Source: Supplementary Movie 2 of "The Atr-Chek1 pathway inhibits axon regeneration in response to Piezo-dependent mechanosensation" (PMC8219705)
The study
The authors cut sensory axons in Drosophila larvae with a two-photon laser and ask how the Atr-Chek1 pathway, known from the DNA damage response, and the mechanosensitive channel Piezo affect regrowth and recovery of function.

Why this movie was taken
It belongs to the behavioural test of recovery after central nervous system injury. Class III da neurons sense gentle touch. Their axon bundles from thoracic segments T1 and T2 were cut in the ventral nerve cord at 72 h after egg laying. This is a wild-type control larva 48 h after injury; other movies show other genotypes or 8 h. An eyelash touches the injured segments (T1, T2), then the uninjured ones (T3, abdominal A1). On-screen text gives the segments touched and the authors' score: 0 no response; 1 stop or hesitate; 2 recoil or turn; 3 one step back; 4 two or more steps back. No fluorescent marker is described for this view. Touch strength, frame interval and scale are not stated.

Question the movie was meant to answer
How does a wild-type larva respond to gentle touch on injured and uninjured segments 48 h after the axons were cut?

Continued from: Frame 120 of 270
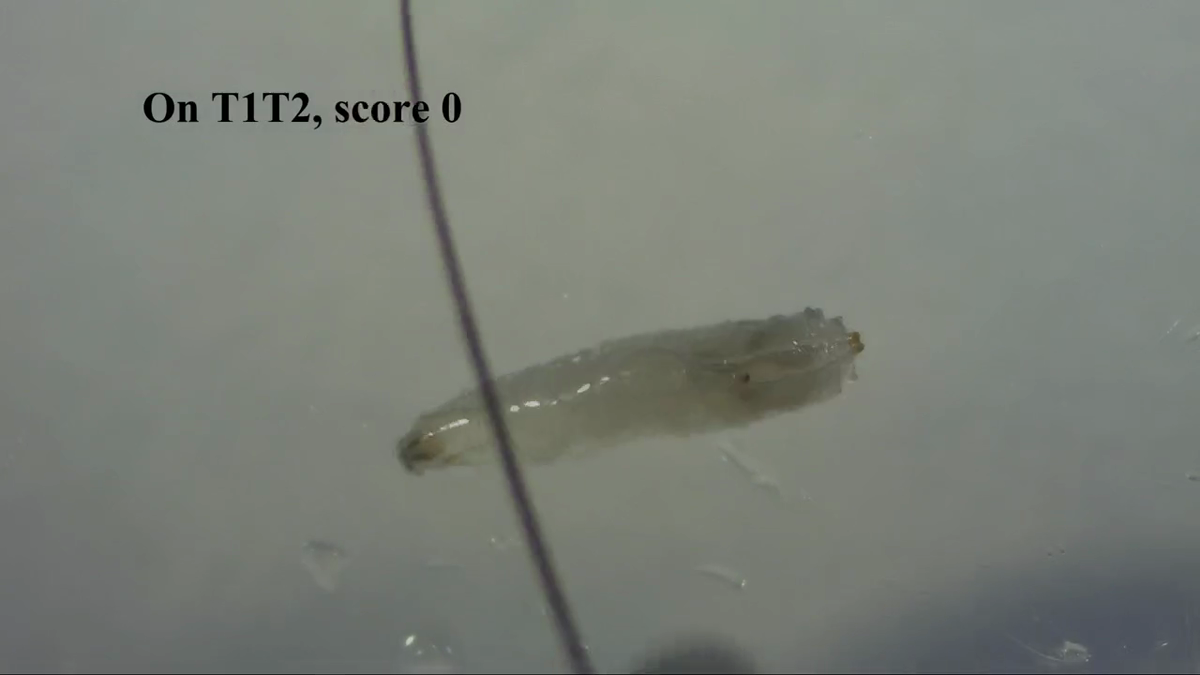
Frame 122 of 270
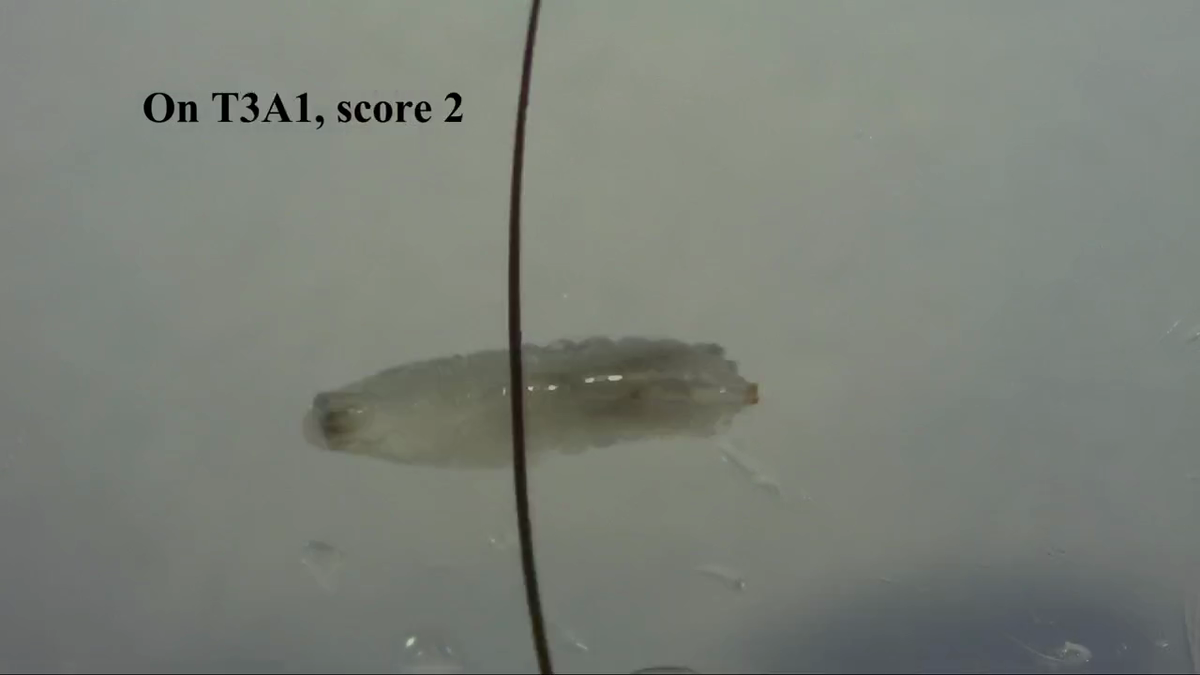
The test now moves to the larva's intact touch pathway. The caption changes to T3/A1, where class III axons were not cut, so touch here should still be able to reach the interneurons that interrupt crawling. The larva shows no visible change until an abrupt jump forward and a change of heading in the last step. Because this coincides with the caption change, it is probably an edit that leaves out some crawling, not a recoil or turn. The T1/T2 trial therefore ends without a clear stop or retreat, in line with the score of 0.

The larva reappears with its mouthparts set back inside a rounded head lobe and its rear segments gathered into coarse folds, probably a contracted phase of a stride. The eyelash crosses just short of halfway along the body, so it probably lies over abdominal segments somewhat behind A1. The bunched rear makes the exact segment uncertain, but neurons there were not targeted by the cut either. No dent confirms contact. The score of 2 is the authors' verdict; a recoil or turn has yet to be seen.

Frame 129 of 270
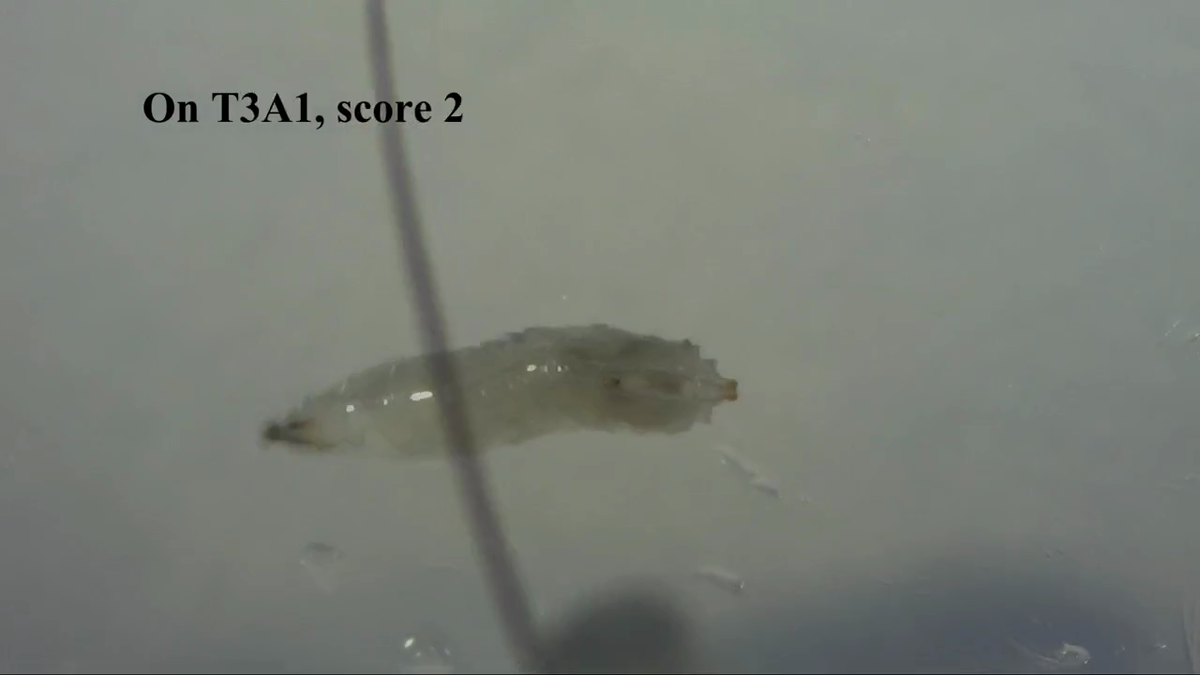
The larva keeps crawling as the eyelash lifts from near the middle of its body, so touch on uninjured segments has not yet clearly interrupted its stride. The mouthparts, first held inside the rounded head lobe, push to its tip while the front narrows into a cone. The head advances about twice as far as the tail and the body lengthens, as in the reaching phases before any contact. The rear stays coarsely folded, so the extension comes mainly from the front segments, probably as their muscles relax and body fluid presses forward.

The body also goes from nearly straight to gently arched, with the head angled to one side. This could be the start of the turn scored 2, or ordinary steering during a reach; it is still too small to decide. The hair is sharp over the larva at first, behind where T3/A1 probably lies, then blurs as it rises, so any contact was probably early and not squarely on the segments named in the caption. A response could still follow, but there is no recoil so far.

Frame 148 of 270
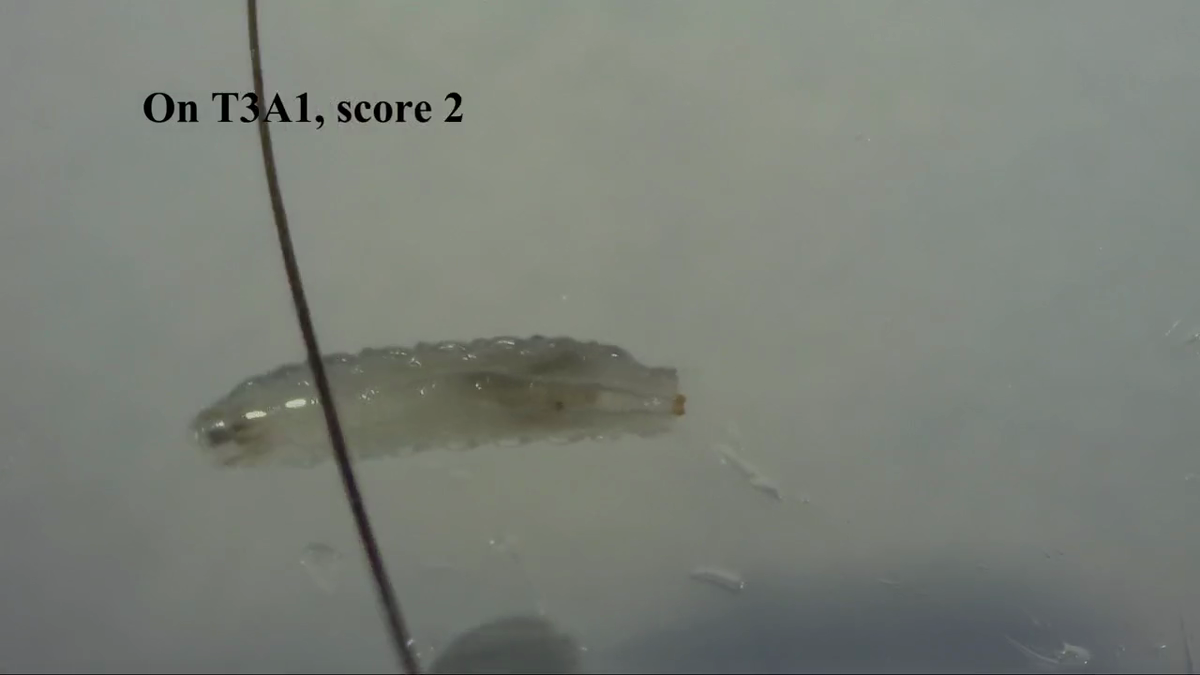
The larva completes another crawling stride, and its intact T3/A1 touch pathway still has not visibly interrupted the motor rhythm. The mouthparts first hold almost still while the front changes from a narrow cone to a broad, blunt end. Meanwhile the coarse folds at the rear smooth out and finer folds appear farther forward, as expected if posterior muscles relax while a contraction wave moves toward the head. The head and tail then advance, the head faster at the end, leaving the mouthparts set back inside a rounded head lobe.

The arched body straightens over the same interval, so the earlier bend was more likely steering or part of the reach than the turn scored 2. Any contact before the hair lifted also drew no clear delayed response.

The eyelash is now lowered into focus across the rear thorax, plausibly at T3/A1. Without a dent, contact is unproven, so the missing recoil may simply mean that class III neurons there have not yet been effectively stimulated.

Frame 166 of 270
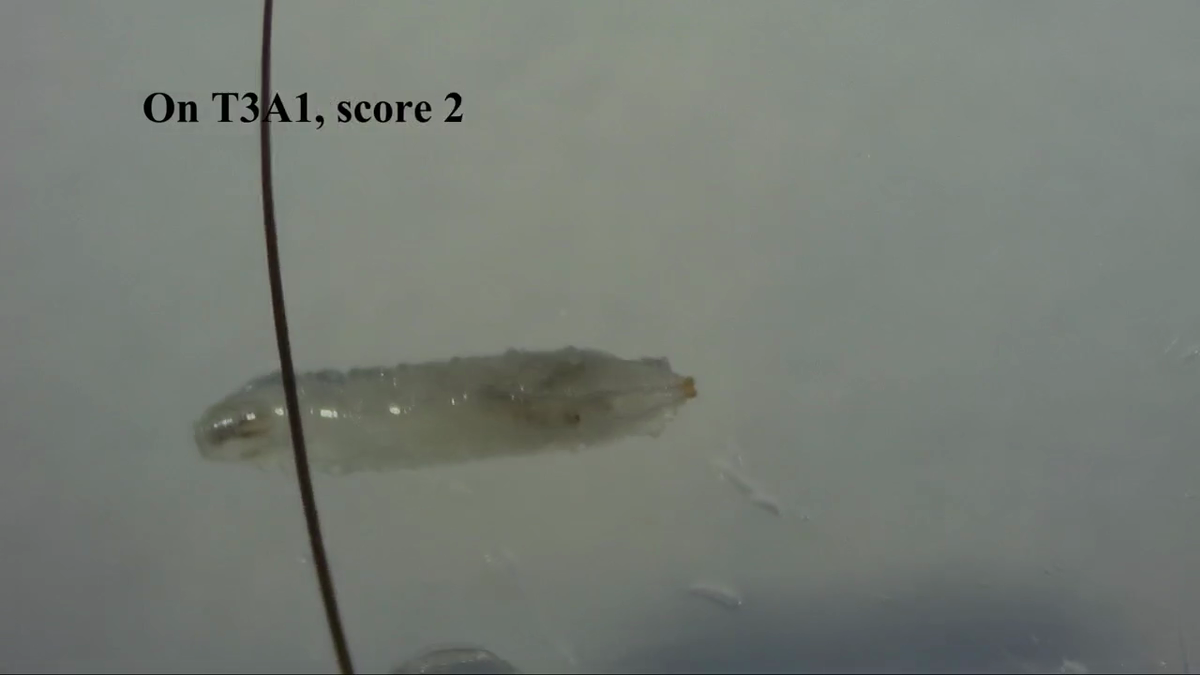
The larva now makes its first clear retreat, so touch near T3/A1 is probably reaching the motor circuit. It begins with an ordinary reach: the mouthparts push forward quickly into a narrow cone and the tail advances slightly. It holds briefly under the eyelash, then backs up steadily. The head loses about all the ground it had gained and becomes blunt, and the tail slides backward too. That separates this from the earlier head withdrawals, in which the tail advanced or held still.

The hair drifts toward the head as the larva moves the other way, so it is not simply dragging the animal back. Intact class III axons have probably driven interneurons that halt forward waves and start a backward contraction, though no wave is resolved. The retreat is short, without a clear turn, fitting the recoil in the authors' score of 2.

This strengthens the case that T1/T2 failed from lost sensory relay, not motor incapacity, although touch force may differ. The hair ends nearer T1/T2 only because of these movements; the retreat began while it crossed farther back.

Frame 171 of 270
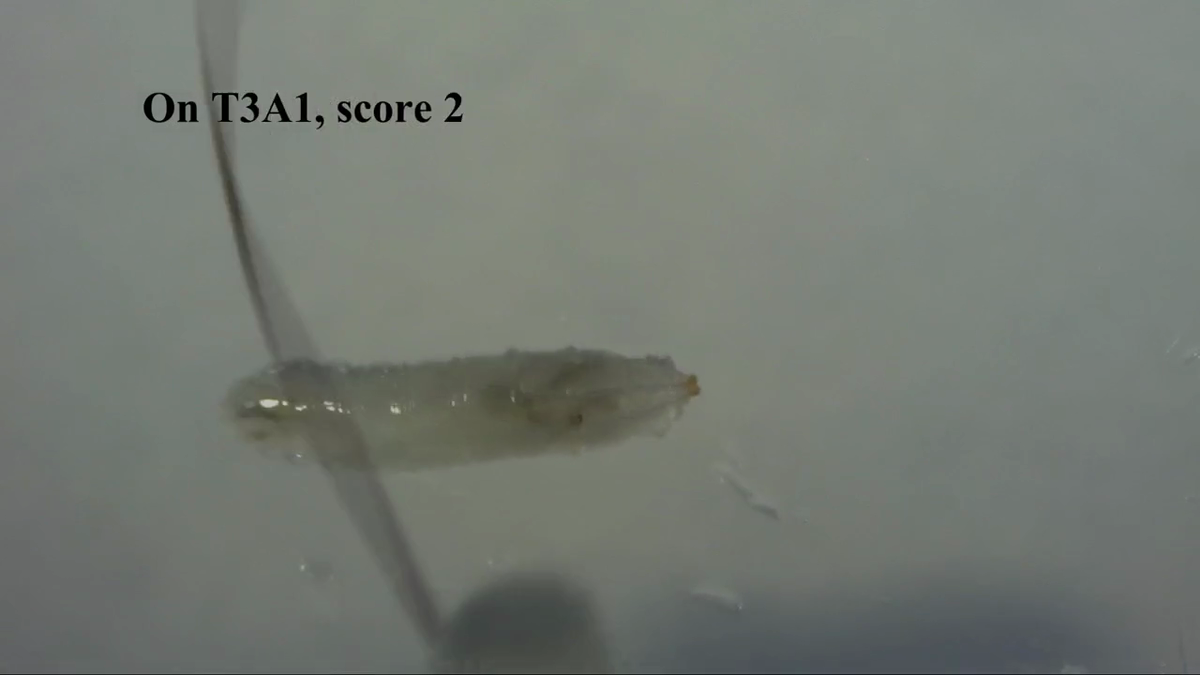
The larva extends its retreat with a second, sharper recoil confined to the front, further evidence that touch near T3/A1 engages its withdrawal circuit. The animal first holds almost still under the hair, and then the head pulls back abruptly between two recorded frames, becoming a broad, rounded lobe with the mouthparts set back. The tail stays in place, so the body shortens from the head end, probably by contraction of longitudinal muscles in the head and thorax. Unlike the preceding phase, in which the tail also slid backward, this is not whole-body backing. It fits a recoil scored 2 better than a completed backward step.

The eyelash lifts and blurs at the same moment, shifting tailward over the thorax. The withdrawal could therefore be a response to the continuing touch or to its release, or the hair may have dragged the wet cuticle slightly. The jump may also reflect frames missing from the recording, so its speed is uncertain. No sideways turn is evident, and forward crawling has not resumed.

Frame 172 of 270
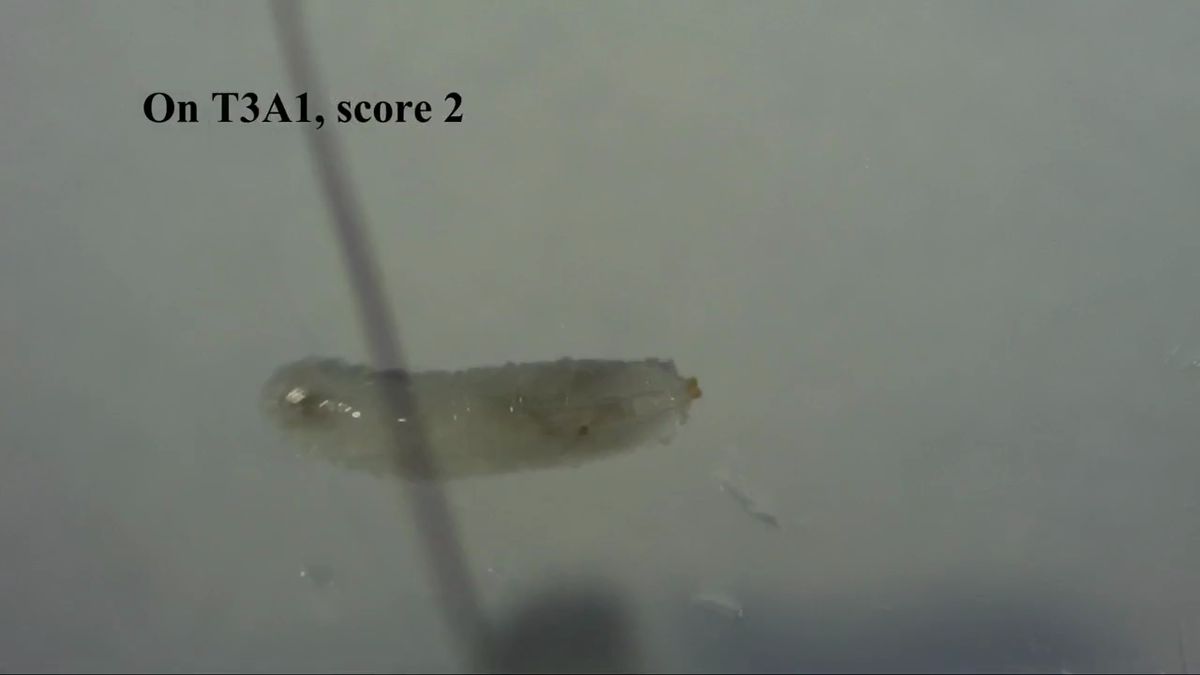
The larva's front end is still withdrawing while the rear stays put, so the recoil noted last time had not finished. In this single step the head tip pulls back by a little under a tenth of the body's length, and the mouthparts end up deeper inside a rounded lobe. The tail does not move, so the body shortens from the front only, probably because longitudinal muscles in the head and thorax contract. This fits a recoil, scored 2, rather than a backward step, in which the rear would also give ground.

The eyelash is blurred and moves tailward, in the same direction as the head. Drag therefore cannot be excluded, although its defocus suggests that it is lifting away, leaving a continuing touch response or release as alternatives. Its double image in the earlier frame suggests mixed moments, so the withdrawal's speed remains uncertain. The head shifts only slightly sideways, too little to call a turn.

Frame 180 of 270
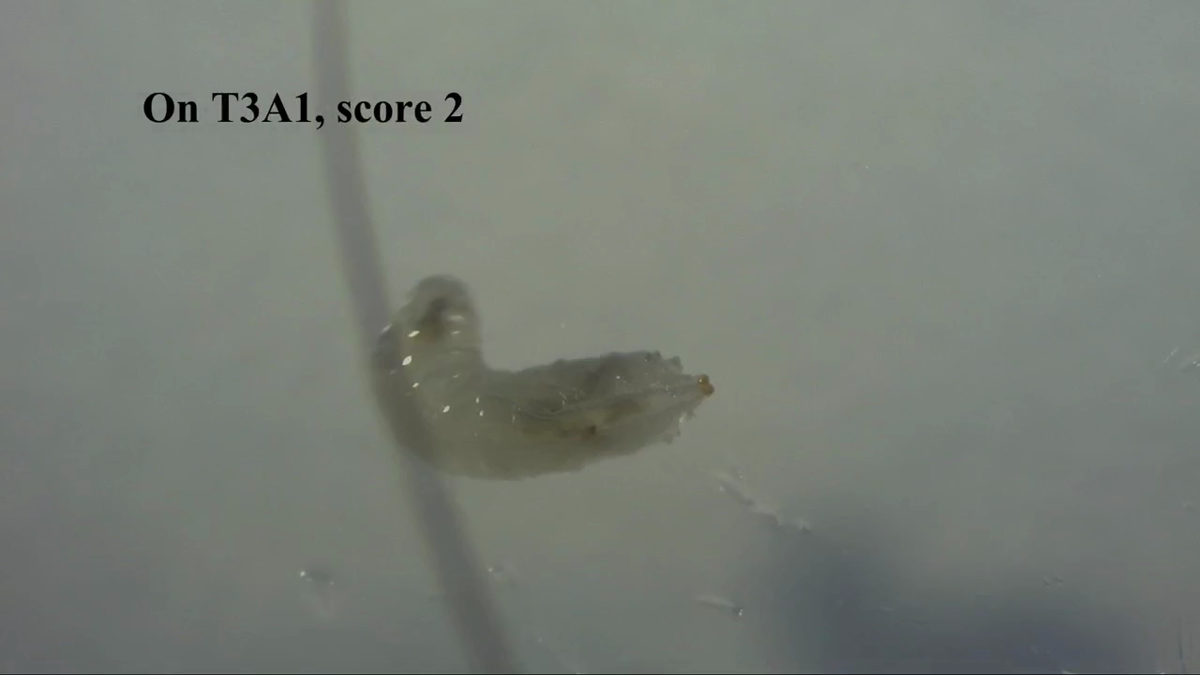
The larva turns sharply away from its forward path, so its withdrawal now includes both the recoil and the turn covered by a score of 2. After barely moving at first, the front swings steadily to one side until the head stands at about a right angle to the trunk. The bend lies in the thorax and probably the foremost abdominal segments. The rear stays almost in place, with the tail slipping back only slightly. Longitudinal muscles on the inner side of the bend have probably shortened more than those on the other; earlier work links such bends to left-right asymmetric activity in the front segments.

The hair is blurred and nearly stationary while the head swings along it, so drag cannot easily explain the turn, which weakens that concern about the recoil. T1 and T2 probably take part in this bending, implying that their motor output works. This supports a sensory cause for the earlier silence, though touch strength may still have differed between trials.

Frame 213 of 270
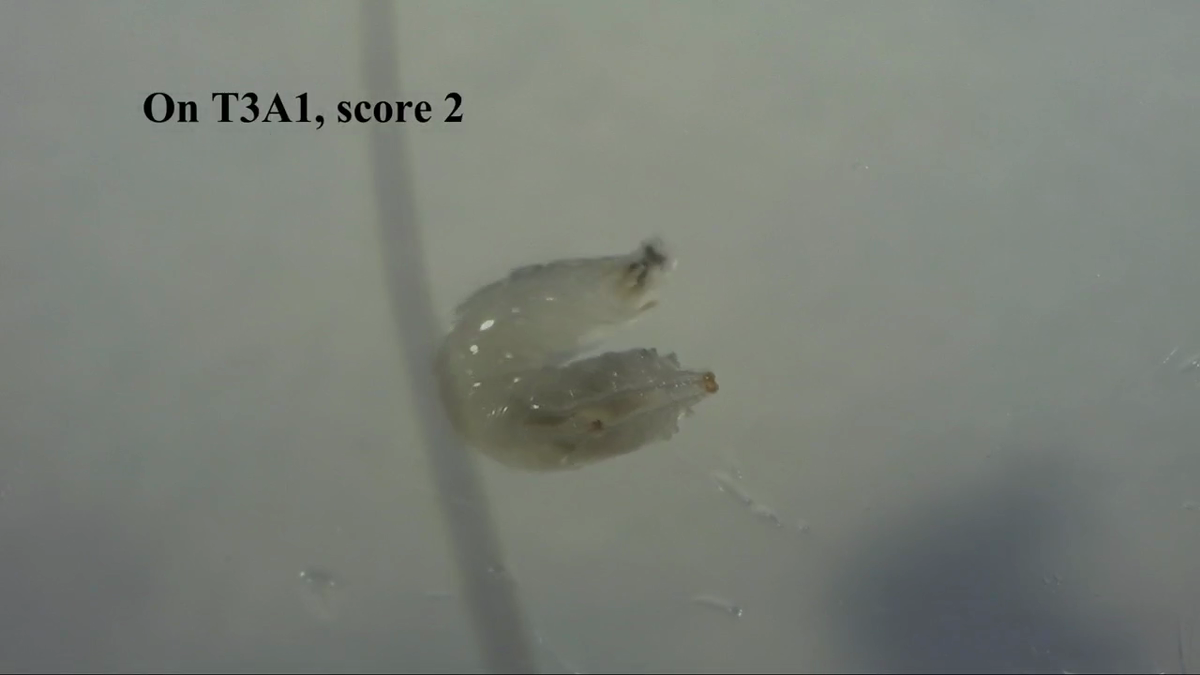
The larva extends its escape turn into a near-complete reversal of heading, so the touch response has become a new direction of travel rather than a brief flinch. The head first reaches outward as a narrow cone, then draws back and becomes blunt. It next swings toward the tail and reaches again, ending almost parallel to the trunk with the body in a U. Alternating head extension with bending probably lets the animal sample and redirect its path, while stronger shortening along the inner side keeps the trunk curved.

The tail stays nearly fixed, so this is turning, not backward stepping, consistent with a score of 2. Late on, the outer curve of the bend shifts tailward as the head extends with its mouthparts at the tip, perhaps the first pull along the new heading, though a full stride is not yet visible.

The blurred hair barely moves during the main swing and still overlaps the outer edge of the bend at the end, although the body has drawn most of the way out from under it. It is far out of focus, so firm contact is unlikely, and the head swings well away from it. The turn is therefore probably self-driven.

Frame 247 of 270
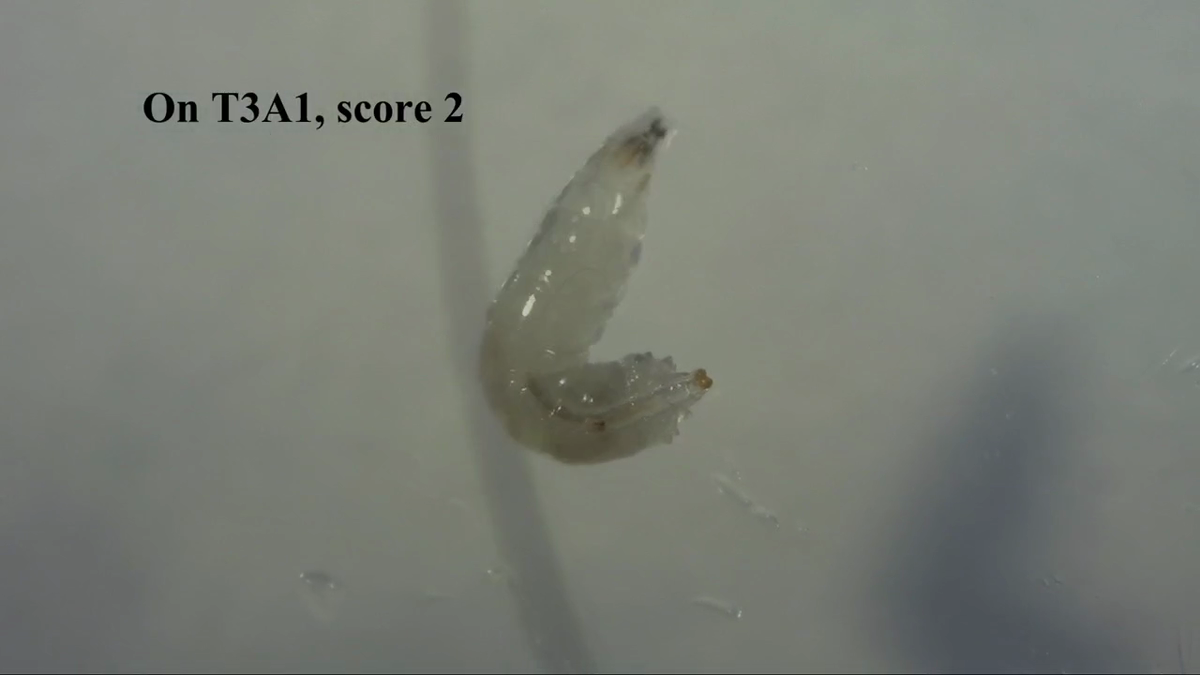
The larva opens out of its extreme U-bend and starts moving along a new heading, so withdrawal is giving way to redirected locomotion. The head first pulls back into a rounded lobe and swings away from the tail, then pushes out into a long cone. After a smaller pull-back it reaches farther and roughly holds. Partial relaxation of the inner-side muscles would open the bend, while fluid pressure from narrowing front segments probably drives the reaches.

The tail hardly moves, yet the front limb lengthens, the rear limb shortens, and the bend's outer edge shifts tailward. More of the trunk now lies along the new heading, supporting the suggested first pull, though no full stride has followed.

The near-complete reversal noted earlier was therefore the extreme of a head sweep; the larva settles on a large but smaller turn, still consistent with the score of 2. The defocused hair drifts alongside the bend, so further contact is uncertain, but the reaches point away from it and are probably self-driven.

